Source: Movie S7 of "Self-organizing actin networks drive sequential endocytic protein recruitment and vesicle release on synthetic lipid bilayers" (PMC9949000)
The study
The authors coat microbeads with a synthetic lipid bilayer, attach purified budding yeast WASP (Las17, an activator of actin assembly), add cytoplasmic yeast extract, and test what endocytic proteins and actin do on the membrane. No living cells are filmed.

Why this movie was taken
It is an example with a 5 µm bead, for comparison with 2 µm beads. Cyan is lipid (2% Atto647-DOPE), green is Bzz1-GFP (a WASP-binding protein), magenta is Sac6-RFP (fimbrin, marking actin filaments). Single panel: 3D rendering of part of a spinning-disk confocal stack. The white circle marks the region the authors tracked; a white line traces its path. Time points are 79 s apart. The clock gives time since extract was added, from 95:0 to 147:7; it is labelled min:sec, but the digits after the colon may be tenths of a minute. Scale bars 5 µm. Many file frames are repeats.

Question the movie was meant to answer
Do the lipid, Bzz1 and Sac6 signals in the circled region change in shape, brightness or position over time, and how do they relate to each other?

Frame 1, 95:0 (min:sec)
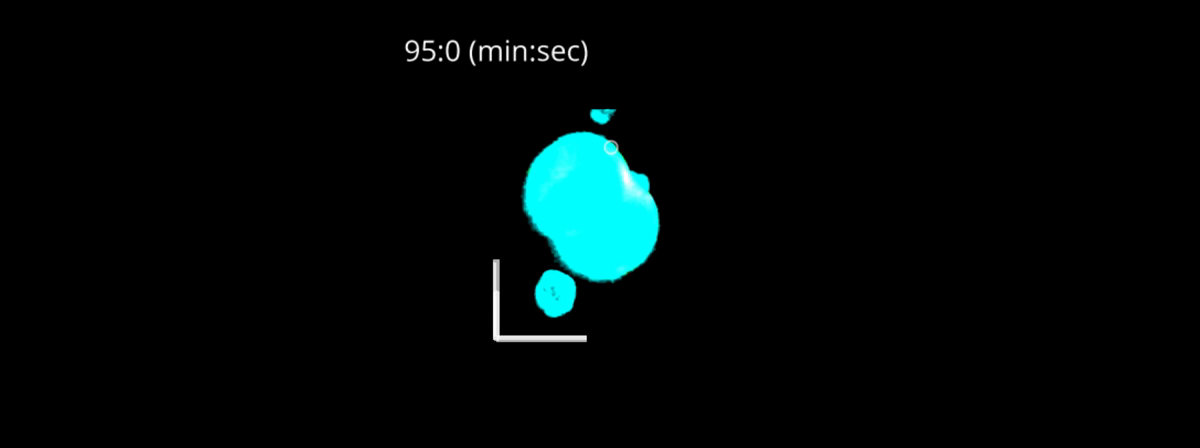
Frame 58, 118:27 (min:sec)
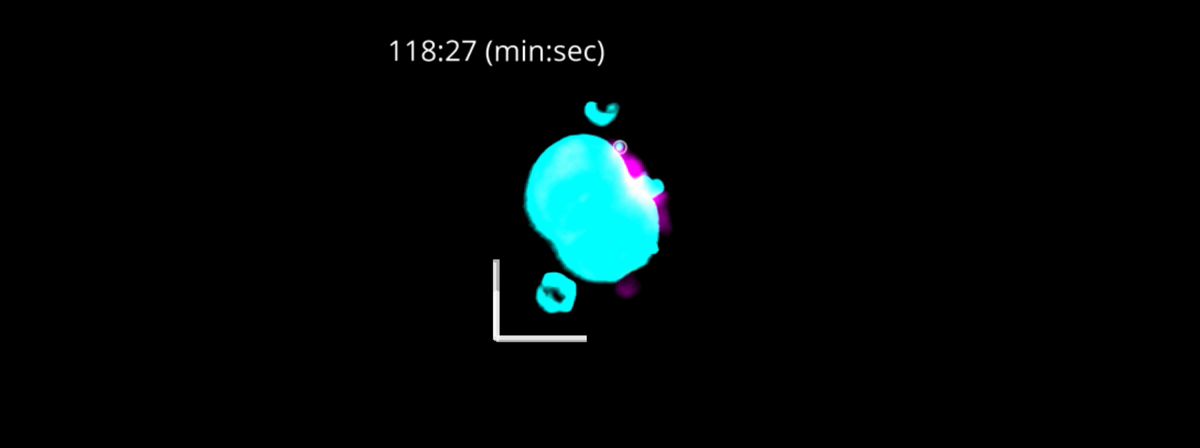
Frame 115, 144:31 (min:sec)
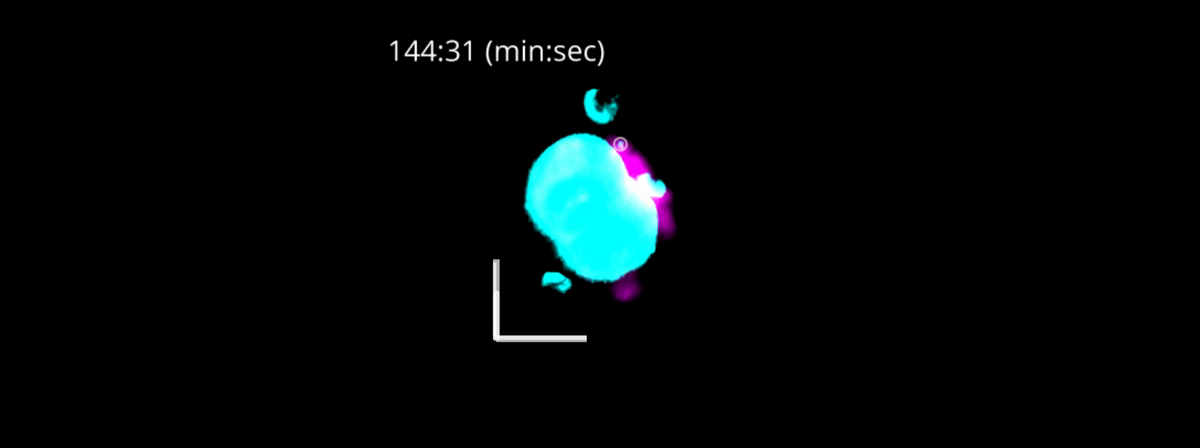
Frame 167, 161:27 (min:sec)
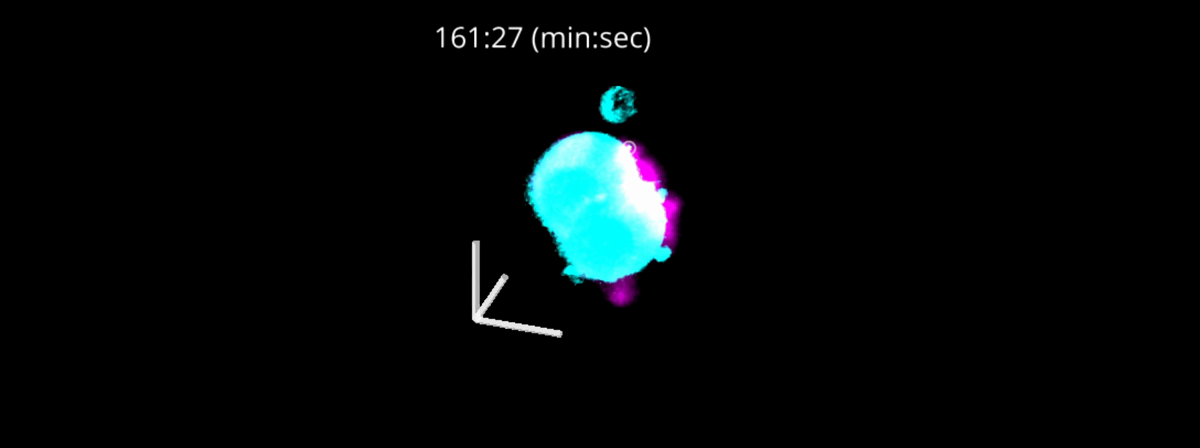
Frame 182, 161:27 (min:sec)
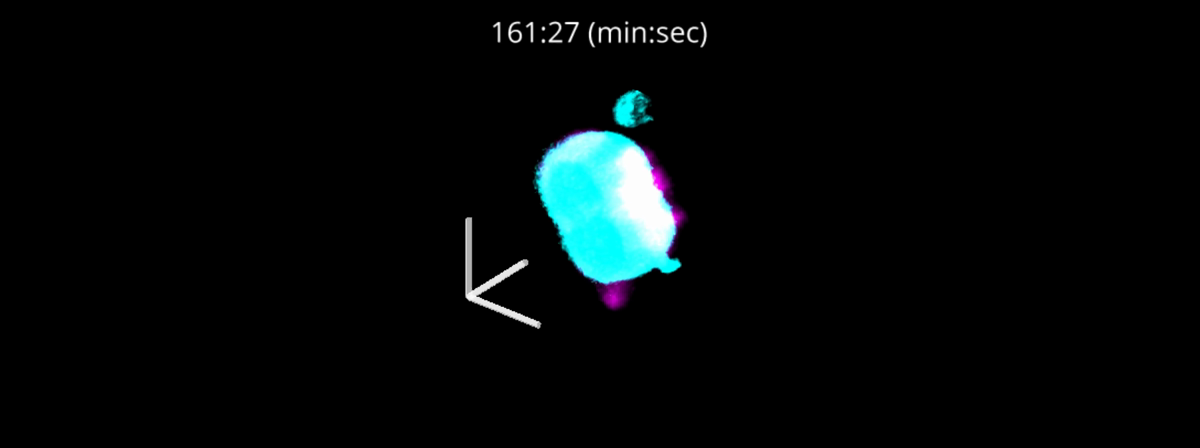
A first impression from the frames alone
Smooth membrane domes, narrows at its base and becomes a spot inside the Sac6 network on a 5 µm bead. Seen: the circled rim is smooth at 95 to 100 min, domes at about 103 min, has a narrowed base by about 110 min and is a round lipid spot just off the bead by 118 min. Sac6 grows beneath and around it, and by about 137 min a Sac6-filled gap shows no visible neck. Inference: actin-associated budding, possibly scission, from a supported bilayer on a surface flatter than a 2 µm bead. The lipid leaves a stiff support over many minutes, whereas yeast endocytosis takes tens of seconds once actin assembles. That suggests slow load build-up against bead adhesion. A hidden tether or lipid dragged from a pre-existing defect remains possible.

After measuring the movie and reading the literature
Actin network pulls membrane blob off a bead
On one bead coated with artificial membrane, a small patch of membrane slowly bulges, rounds up and ends as a dot inside a growing actin network; the authors themselves circled, plotted and reported this event, and whether the dot is truly cut free is untested.

Untested first: whether the spot is cut free. That needs bleaching of the spot, raw unsaturated profiles or electron microscopy of this neck, and none was available. There were also no movies without actin or WASP to compare.

What is seen, in one event on one bead: the circled rim is smooth at 95-99 min, bulges by 103-105, narrows at its base by about 111 and is a round spot at the rim by 113-119. The circle moves 0.20 um by 105 min, 0.38 by 113 and 0.52 by 126, then stays at 0.45-0.61 um to 160 min. A control arc of the rim shifts by 0.09 um at most, so drift does not make the bulge. Sac6 in the gap rises before and during the move. The main actin mass grows from the side, along the groove between beads.

Two measurements weaken the claim of separation. Lipid in the gap is still 187 of 255 at 137 min and reaches 25-62 only after 147, and by then the spot itself has dimmed. The rim on the groove side has also drawn back. Part of the dark gap may therefore be dimming or rim retreat. I put bilayer-derived budding at about 85% and true scission at about 50%; a thin tether fits nearly as well.

In 3 of 3 other movies opened, a lipid spot moves out with Sac6; bulging was seen close up in 2, and a clean gap in 2. All were selected by the authors. Their counts support a role for actin and WASP: 0.248 events per bead against 0.048 with either removed, though the spread is as large as the means. With latrunculin, structures close to the bead increase (0.837 against 0.216 per bead), so early bulging may not need actin, as the authors say.

None of this is new. Figure S4, middle panel, is this very event, with its lipid montage and its displacement, Sac6 and Bzz1 traces. The text reports 37 such videos, compares bead sizes and notes that the process is far slower than in yeast, suggesting dilute extract or low friction. Pull-then-cut scission and actin pulling of flat membrane into buds are published elsewhere. What remains is the reader's idea that adhesion to a stiff bead sets the pace. It was not found in the passages read, but no measurement here bears on it.

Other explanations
1. Still tethered by a nanotube (about 45%, compatible with budding). For: plateau at about 0.5-0.6 um projected. Against: gap falls to 25-62 of 255 after 147 min, though dimming contributes.
2. Lipid dragged from a pre-existing defect or bulge (about 12%). For: other bumps are already on this bead at frame 1. Against: the circled rim was smooth at this resolution.
3. Vesicle arriving from solution (about 3%). Against: first continuous with the rim.
4. Pure drift, threshold or bleaching artefact (about 2% for the bulge). Against: control arc SD 0.034 um; authors drift- and bleach-corrected. For the late gap alone this is a real contributor.
5. Curvature proteins make the first bulge and actin only moves it (about 20% as a contributor). For: latrunculin beads have most membrane structures within 100 nm, 0.837 per bead against 0.216, with Bzz1 still recruited. Already proposed by the authors.
6. Slow pace set by dilute extract or low scission friction: offered by the authors; not separable here.

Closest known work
Nearest: PMC9949000 (opened): same event, movie and claim; only the adhesion-load speculation is left over. PMC10235984 (PNAS version): tried, not in the open collection. PMC5576516 (opened): friction-driven scission of BAR-scaffolded tubes by pulling; names actin and yeast Rvs; differs in using motors or external pulling on tubes. PMC9237132 (opened): actin and dynamin turn flat membrane into a cone, a narrow-necked bud, then a vesicle in live chromaffin cells; same shape order, different system. Abstract only: PMC5915599, Arp2/3 actin bending vesicle membranes; PMC6834286, stiffness of reconstituted yeast actin patches.

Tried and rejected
First ring tracker jumped to white overlap areas, discarded; a tighter window gave a smooth track. Threshold connectivity void because the ring overlay bridges spot and bead. Spot fading as proof of isolation rejected: bead saturated, other lipid objects also shrink late. Lipid just beyond the ring was too noisy to use: 101 at 136.7 min, 244 at 147, 78 at 160. First media-6 crop missed the circle, redone in a check, whose last panel may include the authors' track line, so no neck is claimed there.

